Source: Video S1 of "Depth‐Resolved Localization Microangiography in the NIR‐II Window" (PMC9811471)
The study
The authors build a fluorescence imaging system with two short-wave infrared cameras viewing the same field from +20° and -20°. They localize and track flowing fluorescent micro-droplets, and use the sideways offset between the two views to calculate depth.

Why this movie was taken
It belongs to the in vivo test. An anaesthetised female athymic nude mouse (scalp removed, skull intact) was imaged from above during and after intravenous injection of micro-droplets (mean diameter about 4.7 µm) containing PbS/CdS quantum dots; emission beyond 1300 nm was collected. The two views are overlaid: camera 1 red, camera 2 cyan. Colour therefore marks the camera, not a different label; one droplet can appear as a red and a cyan spot. Small circles probably mark localized droplets, but no legend was available. Recording was at 40 Hz (20 ms exposure); the printed clock runs from 0.000 to 4.625 s, an excerpt of a 30 min recording. Scale bar 1 mm. Vessels are not separately labelled.

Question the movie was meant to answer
How do the injected droplets behave over time in the brain vessels, as seen by both cameras?

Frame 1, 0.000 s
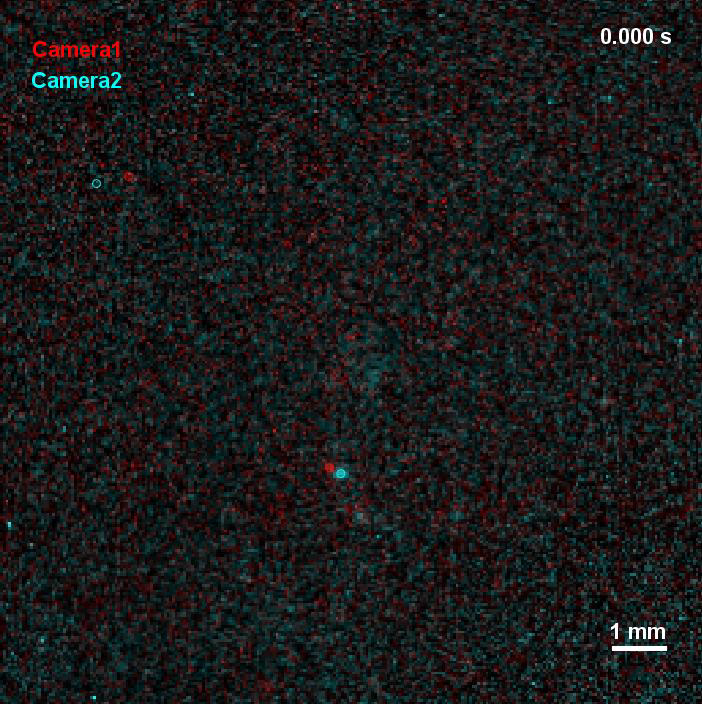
The system is the blood circulation of a living mouse brain, seen through the intact skull. In mice generally, arteries feed a branching network over the cortical surface, arterioles dive into the tissue and supply capillaries, and veins return the blood to large sinuses such as the superior sagittal sinus beneath the skull. Blood takes about a second to cross this network, moving at millimetres per second or more in large vessels and usually around a millimetre per second or less in capillaries. The injected droplets, about 4.7 µm across and so slightly smaller than a mouse red cell, should ride with the blood, and many could probably pass through capillaries. Their paths would then reveal vessel course, flow direction and speed, while the offset between the two views gives depth.

At this moment the brain vessels carry very few detectable droplets, so no vessel is outlined. One compact spot in each view, about 0.2 mm apart, is probably a single droplet. A much fainter pair far from it, about 0.6 mm apart with the camera order reversed, could be another droplet at a different depth or a false match. Weak diffuse signal nearer the middle may be scattered light from deeper droplets, or background. One frame cannot show which droplets are flowing and which are stuck.

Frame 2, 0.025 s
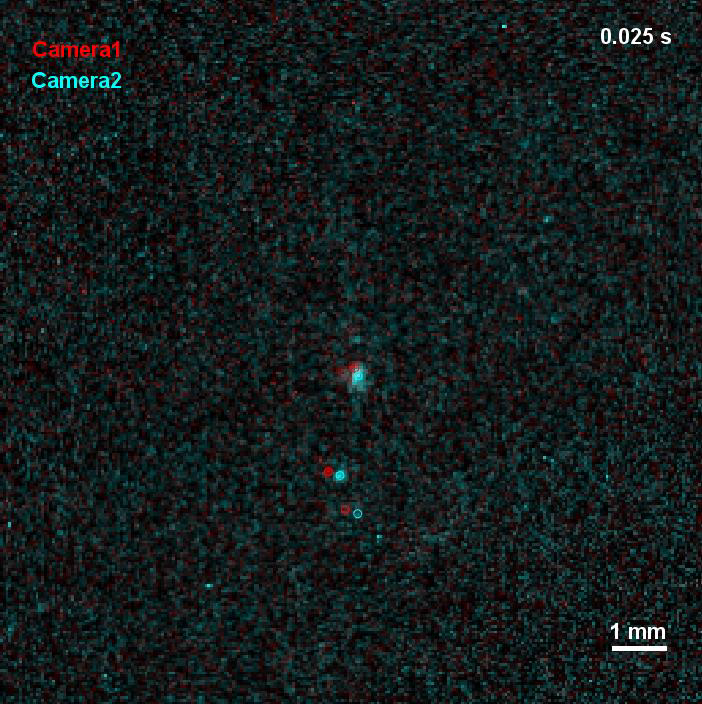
A new droplet, or a tight group, has come into view near the middle of the brain within 25 ms, where only weak haze lay before. The signal is bright and stretched over roughly 0.5 mm, with a faint tail along its long axis. A fast droplet smearing during the exposure could do this, as could several close together or one moving from deeper, more scattering tissue into a shallower vessel. Its two views are offset sideways by only about 0.07 mm, against 0.2 mm for the first droplet, so it probably lies at a different depth.

The first droplet has shifted by no more than 0.03 to 0.07 mm, near the localization limit, so it is either in slow flow or stuck. Close by, a fainter pair with nearly the same offset is now marked where weak signal already existed, suggesting a second droplet at similar depth. The distant wide pair is gone, which makes a false match more likely, although a droplet could have been lost from view.

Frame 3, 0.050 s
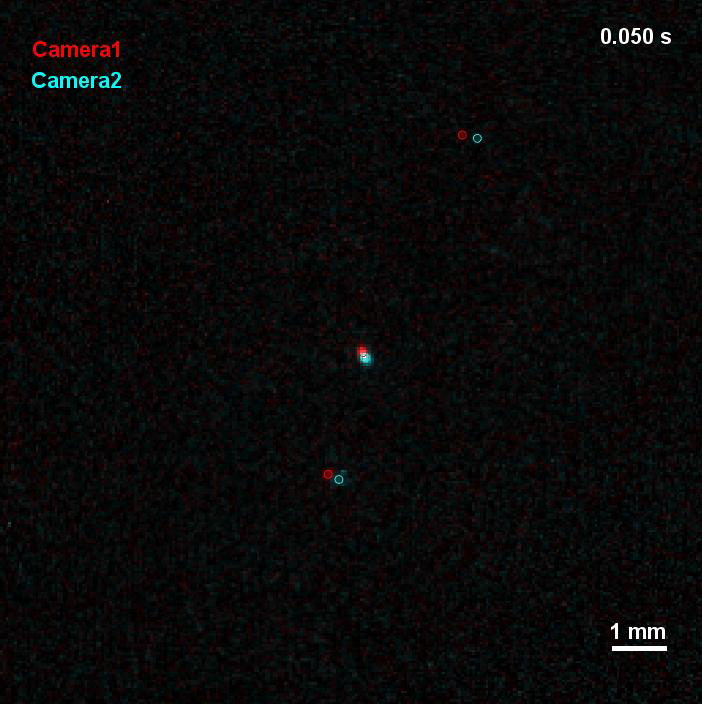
Blood is carrying the central droplet quickly through what is probably a larger vessel. If this is the same droplet as 25 ms ago, it has moved about 0.3 mm, by nearly the same amount in both views, at roughly 13 mm/s. That is far above usual capillary speeds and fits a sizeable artery or a venous sinus; the unknown head orientation leaves open which. The path follows the earlier elongation, with the faint tail lying behind, so motion during exposure probably explains much of the stretching. The droplet now stands out more strongly from background, but its sideways offset stays near 0.07 mm, which weakens my suggestion of a large rise toward the surface.

The first droplet is drifting, not stuck: both views have moved the same way in each step, about 0.11 mm in 50 ms. Roughly 2 mm/s is slow for a large vessel but a little above the median capillary speeds of about 0.5 to 1.4 mm/s measured in awake mouse cortex (PMC9191662), so a small artery or vein is likely. Its apparent dimming is largely display rescaling, which may also hide the faint neighbour. A distant new faint pair, about 0.27 mm apart, needs repeat detection to count as a droplet.

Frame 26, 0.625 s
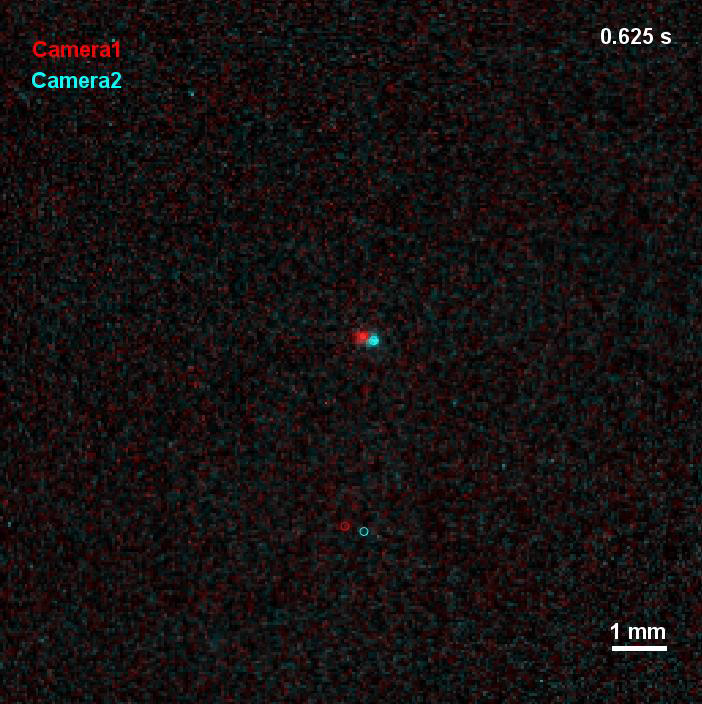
A droplet has probably left a fast vessel and stopped inside a small one. It can be followed in every frame: it slows from about 10 mm/s just after 0.050 s, turns sharply, and by 0.150 s sits about 0.3 mm from its place at 0.050 s. It then stays within about 0.05 mm of that spot through 0.625 s, a net drift of no more than about 0.1 mm/s. Even capillary blood usually moves faster, so it is probably lodged, perhaps where an arteriole narrows.

Because this is the fast droplet itself, my venous-sinus option becomes unlikely, since a wide vessel should not trap it. As it slows, the offset between its views grows step by step from about 0.07 to 0.2 mm, which for these camera angles means a depth change of roughly 0.2 mm, as on entering a penetrating vessel.

The first droplet keeps drifting away at about 3 mm/s until 0.150 s and is then lost, so it was never stuck. Farther along, a faint pair recurs from 0.275 s and shifts by only about 0.25 mm by 0.625 s, so it is probably another droplet in slow flow. Most of the network still carries no detectable droplets.

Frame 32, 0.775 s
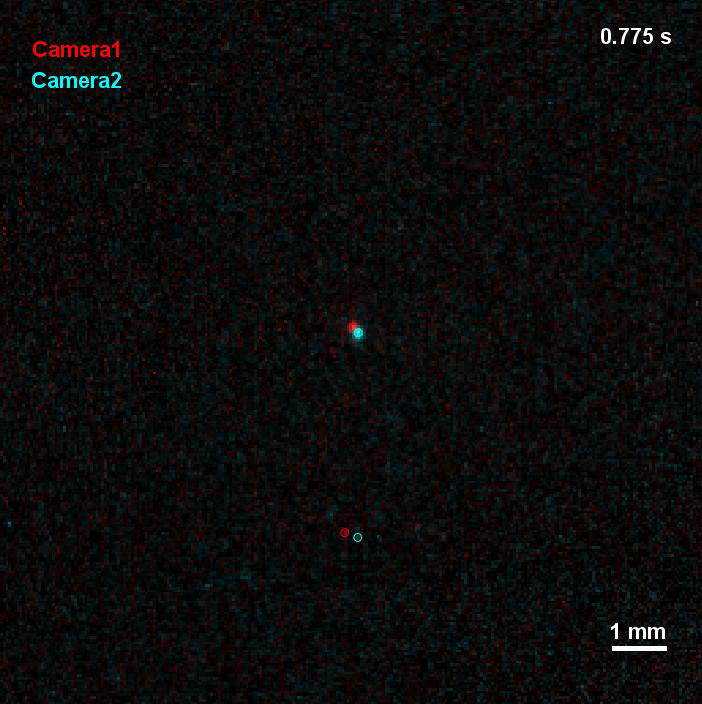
The droplet I took for lodged is moving again, so its stop was temporary and flow through that small vessel was not permanently blocked. It stays within about 0.05 mm until 0.700 s, then speeds up, covering roughly 0.15 mm in the last 25 ms (about 6 mm/s) and turning as it goes. The offset between its two views falls from about 0.2 to 0.1 mm by 0.750 s and then holds while the droplet travels sideways, suggesting a change in depth followed by a run at steadier depth.

One reading is transit through a narrow, slow segment, perhaps a capillary, then along a venule into a faster vein. A droplet squeezed free from an arteriolar narrowing could look similar, and without the sign of the depth change I cannot choose.

Farther away, a faint pair is detected in most frames within about 0.1 mm of one site, so it is probably a real droplet that is slow or stuck.

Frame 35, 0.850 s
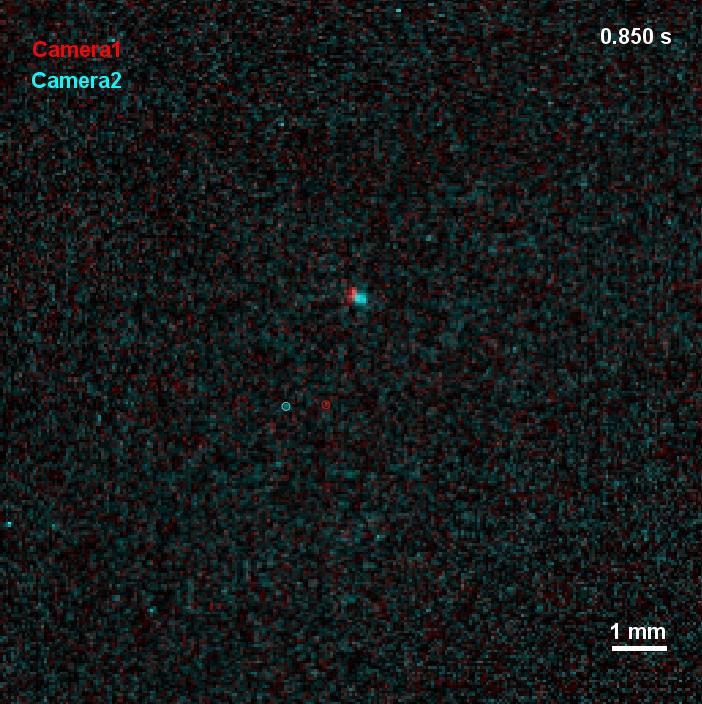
The droplet is being carried along a faster vessel, well past the site where it stalled. It covers about 0.6 mm along a nearly straight course in 75 ms, averaging 8 to 9 mm/s, with hints of further acceleration. That is far too fast for a typical capillary. In mice generally, blood slows as arteries branch and speeds up again as venules merge, so a near-stop followed by sustained fast flow favours my venous reading: capillary or small venule, then a collecting vein. Release from an arteriolar narrowing, or drift toward the faster centre of a vessel, remains possible.

The sideways offset between views stays near 0.1 mm, at most rising slightly to 0.14 mm, so any depth change is small. The droplet stands out less from the noise, perhaps because faster motion smears its light or because it is deeper.

The distant faint droplet stays put until 0.800 s, then drops below detection. The new, wide, camera-reversed pair elsewhere is probably a false match.

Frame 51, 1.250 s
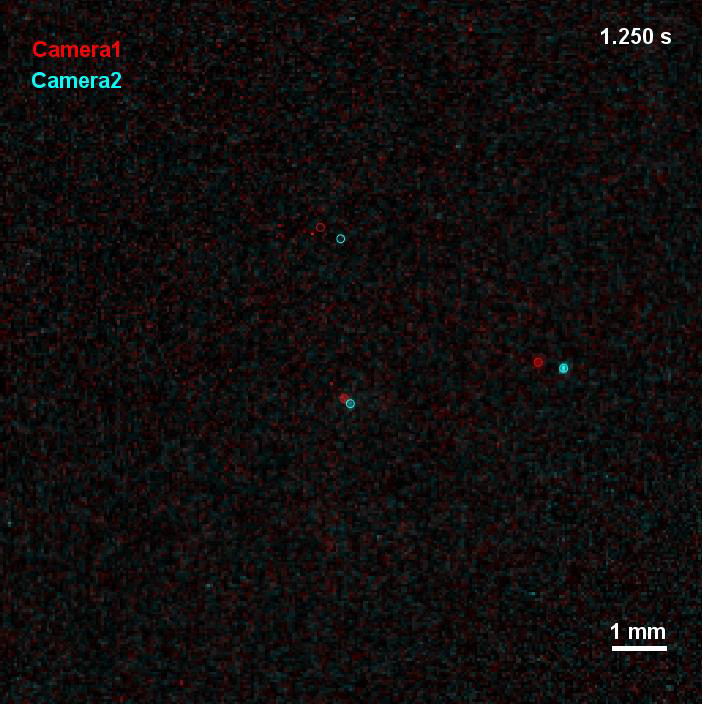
Two droplets are now carried through fast vessels near the middle of the brain in opposite directions. The first continues along a nearly straight course, averaging about 17 mm/s until 0.925 s. Signal in both views then carries on along the same line at about 45 mm/s, easing to roughly 20 mm/s by 1.000 s before it is lost. Only a large vessel should carry it this fast, but in awake mouse cortex the fastest flow, up to 49 mm/s, was in an arteriole (PMC9191662). The speed therefore does not favour a vein, and the rise and fall could be a pulse.

By 0.950 s a second droplet has appeared to one side. It runs toward the first droplet's path at about 14 mm/s, then turns and travels back along nearly the same line the first had taken, slowing to roughly 6 mm/s by 1.250 s. Its view offset of about 0.1 mm matches the first's there, so two vessels with opposing flow, such as an artery and a vein, probably run close together. The slowing would fit blood entering smaller arterial branches, though drifting toward a vessel wall could do the same.

A third, brighter droplet has arrived well to the side, its offset 0.47 mm by 1.250 s, which places it at a clearly different depth. The second's dimming may be partly display rescaling.

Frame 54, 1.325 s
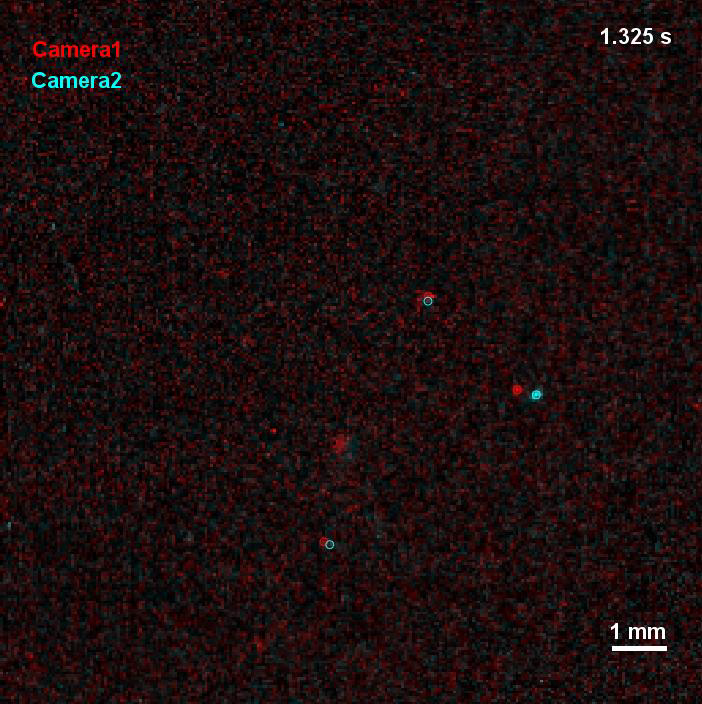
Blood in the central vessel has sped up again, so the slowing I read as entry into smaller arterial branches was transient, and that reading now looks weak. The second droplet goes from about 7 mm/s to 13 to 14 mm/s along a nearly straight path. The pulse could do this in an artery, since a heartbeat in an anaesthetised mouse typically lasts 0.1 to 0.2 s; a bend or narrowing is another possibility. By 1.325 s the droplet is diffuse and unmarked, perhaps from motion or greater depth.

The third droplet runs inward at a steady 8 to 9 mm/s, too fast for typical capillaries. Its view offset falls in every frame, from 0.47 to about 0.36 mm, so its depth changes gradually. Its vessel probably follows the curved brain surface, though a sloping course through tissue would also fit.

A faint pair farther along barely moves for two frames, then shifts slightly, so it may be a slow droplet. Another new pair appears only once.

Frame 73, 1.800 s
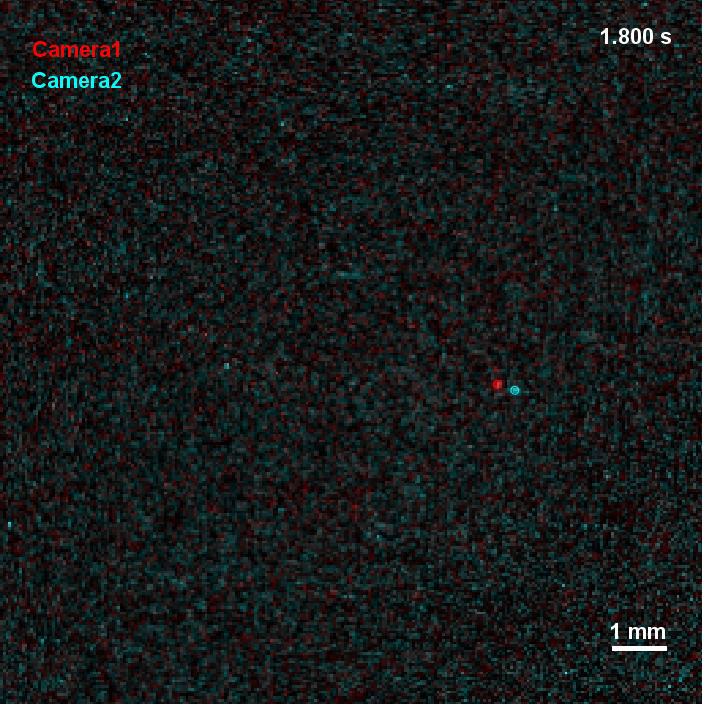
The third droplet has left fast flow near the surface and has probably dived into the small-vessel bed. It can be followed in every frame, so it was not replaced. Its sideways speed drops from 8 to 9 mm/s to an average of about 4 to 5 mm/s by 1.400 s, then to about 1 mm/s by 1.550 s, and then it creeps at roughly 0.5 mm/s, turning slightly.

Its view offset, which had been falling, climbs from about 0.35 to 0.5 mm by 1.400 s, settles near 0.42 mm until about 1.700 s, then falls to about 0.3 mm by 1.800 s. If my curved-surface reading is right, a larger offset means deeper. The droplet would then have sunk some 0.2 to 0.3 mm in 75 ms, as along a penetrating arteriole, drifted slowly among capillaries, and begun to climb, perhaps in a venule. In simulated mouse cortex, mean capillary transit rises with depth from below 0.1 s to about 0.5 s (PMC5347440), so a pause of 0.3 to 0.4 s is plausible; brief lodging could look the same.

The second droplet is picked up again at 1.350 and 1.375 s, still running at more than 10 mm/s, then lost. One of the faint pairs recurs at 1.350 s about 0.2 mm farther on, so it was probably a real, fast droplet; the slow-droplet reading of the other remains unconfirmed.

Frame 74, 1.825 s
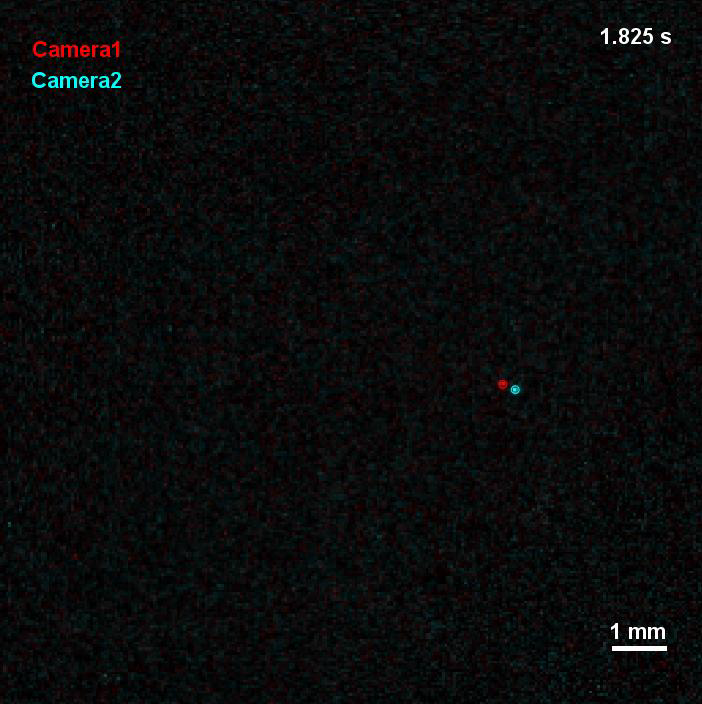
The third droplet is probably still working through the small-vessel bed and changing depth, with little sideways travel. Its view offset falls again, from about 0.31 to 0.23 mm in 25 ms, while the midpoint of its two views shifts only about 0.06 mm, or roughly 2 mm/s. Nearly all of this comes from camera 1, whose spot moves about 0.1 mm; camera 2's barely moves. The step is only slightly above the localization limit, so it continues the earlier fall but does not prove that the droplet has sped up.

The droplet now stands out much more strongly from background. Light from a shallower source scatters less in tissue, so this fits my guess that a falling offset means rising toward the surface, perhaps from capillaries into an ascending venule. Frame-to-frame brightness variation could also explain it. No other droplet is marked, so this one still samples just one route through the network.

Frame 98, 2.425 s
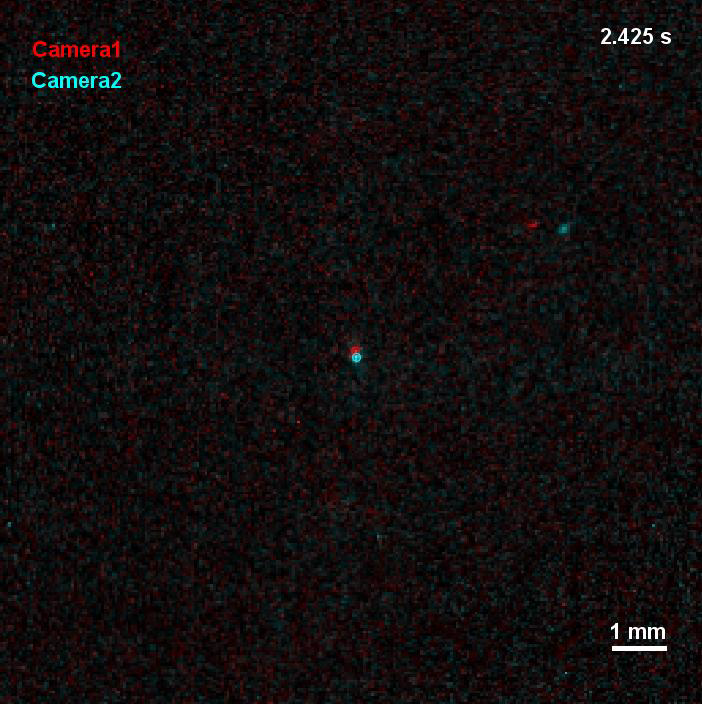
The third droplet has left slow flow and joined a faster vessel, probably a vein draining the small-vessel bed I inferred. Its average sideways speed rises from about 3.6 mm/s up to 1.925 s to 8 to 9 mm/s by 2.125 s, as it travels toward the middle of the brain. Meanwhile its view offset falls from 0.23 mm to nearly zero, then holds. That fits an ascent, or a vessel following the brain's curve, followed by a run at steady depth, and it strengthens my shallower-when-falling guess.

The droplet then slows to about 4 mm/s and turns by roughly a right angle between 2.325 and 2.425 s, moving on at about 6.5 mm/s. A cortical vein joining the superior sagittal sinus could produce this path, but unknown head orientation leaves an ordinary bend or an artery possible.

A new unmarked pair farther to the side, with a 0.6 mm offset, may be another droplet at a different depth. The pair marked once at 2.325 s is probably a false match.

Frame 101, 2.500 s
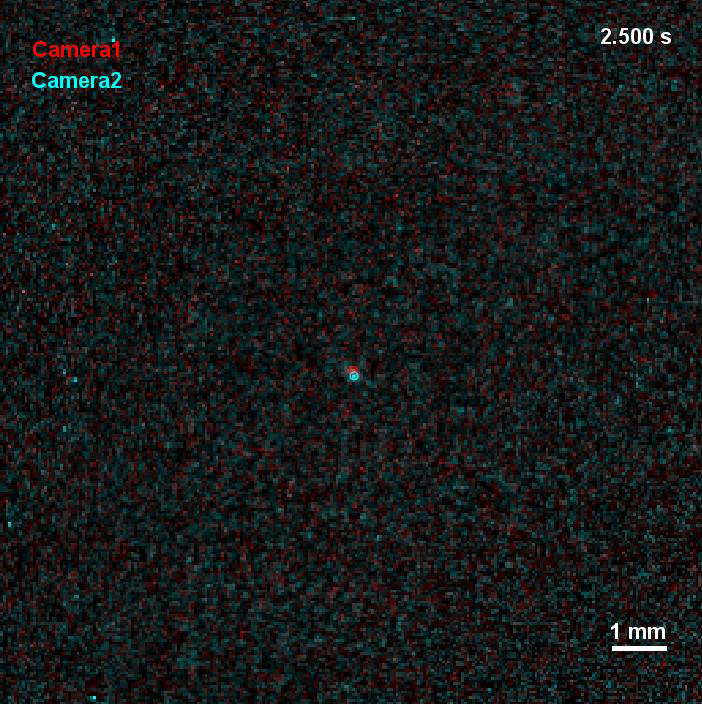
The third droplet stays in steady, moderate flow after its turn, covering about 0.33 mm in 75 ms along a nearly straight course, or roughly 4 to 5 mm/s. Its view offset does not exceed about 0.1 mm, so depth change is small, as in a vessel running roughly parallel to the brain surface. The expected speeding up into a large sinus has not appeared. That makes an ordinary cortical vein, or flow near a sinus wall, at least as likely.

The more lateral pair now counts as a fourth droplet. Both views move inward together at about 8 mm/s by 2.450 s, with the offset steady near 0.6 mm, so it probably travels at a very different depth from the third. Only a fading camera 2 trace remains, advancing more slowly. The blood carrying it may be entering smaller or deeper branches, but display rescaling contributes to the dimming.

Another faint pair barely moves for two frames, then disappears, so a slow droplet and a false match both remain possible.

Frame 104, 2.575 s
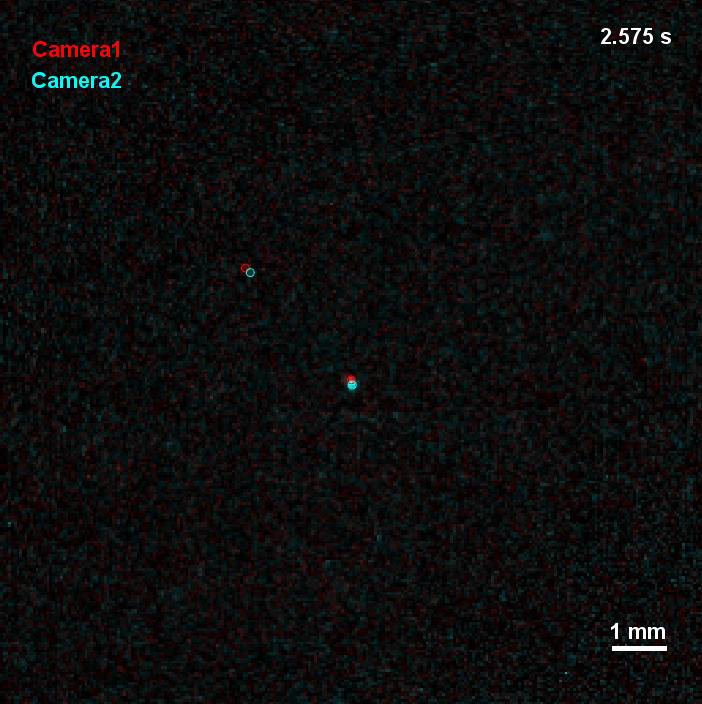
The third droplet is slowing to near-capillary speed, so the blood around it is no longer in the moderate flow I called steady. It covers about 0.08 mm per frame (roughly 3 mm/s) until 2.550 s. In the last 25 ms camera 1's spot hardly moves and camera 2's shifts by only about 0.06 mm sideways, close to the localization limit. Its sideways view offset stays below about 0.1 mm, so there is no sign of a large dive. Speed has fallen since 2.425 s, for about one heartbeat or longer, so pulsation alone seems unlikely. Drift toward a vessel wall, where flow is slowest, would fit a vein or sinus; entry into a smaller arterial branch would too. My venous-drainage reading is therefore weaker.

The droplet stands out strongly from the background, probably partly because slower motion smears its light less. The fourth droplet is no longer evident. A new pair, nearly 3 mm away, is marked once with almost no visible signal, so it is unconfirmed.

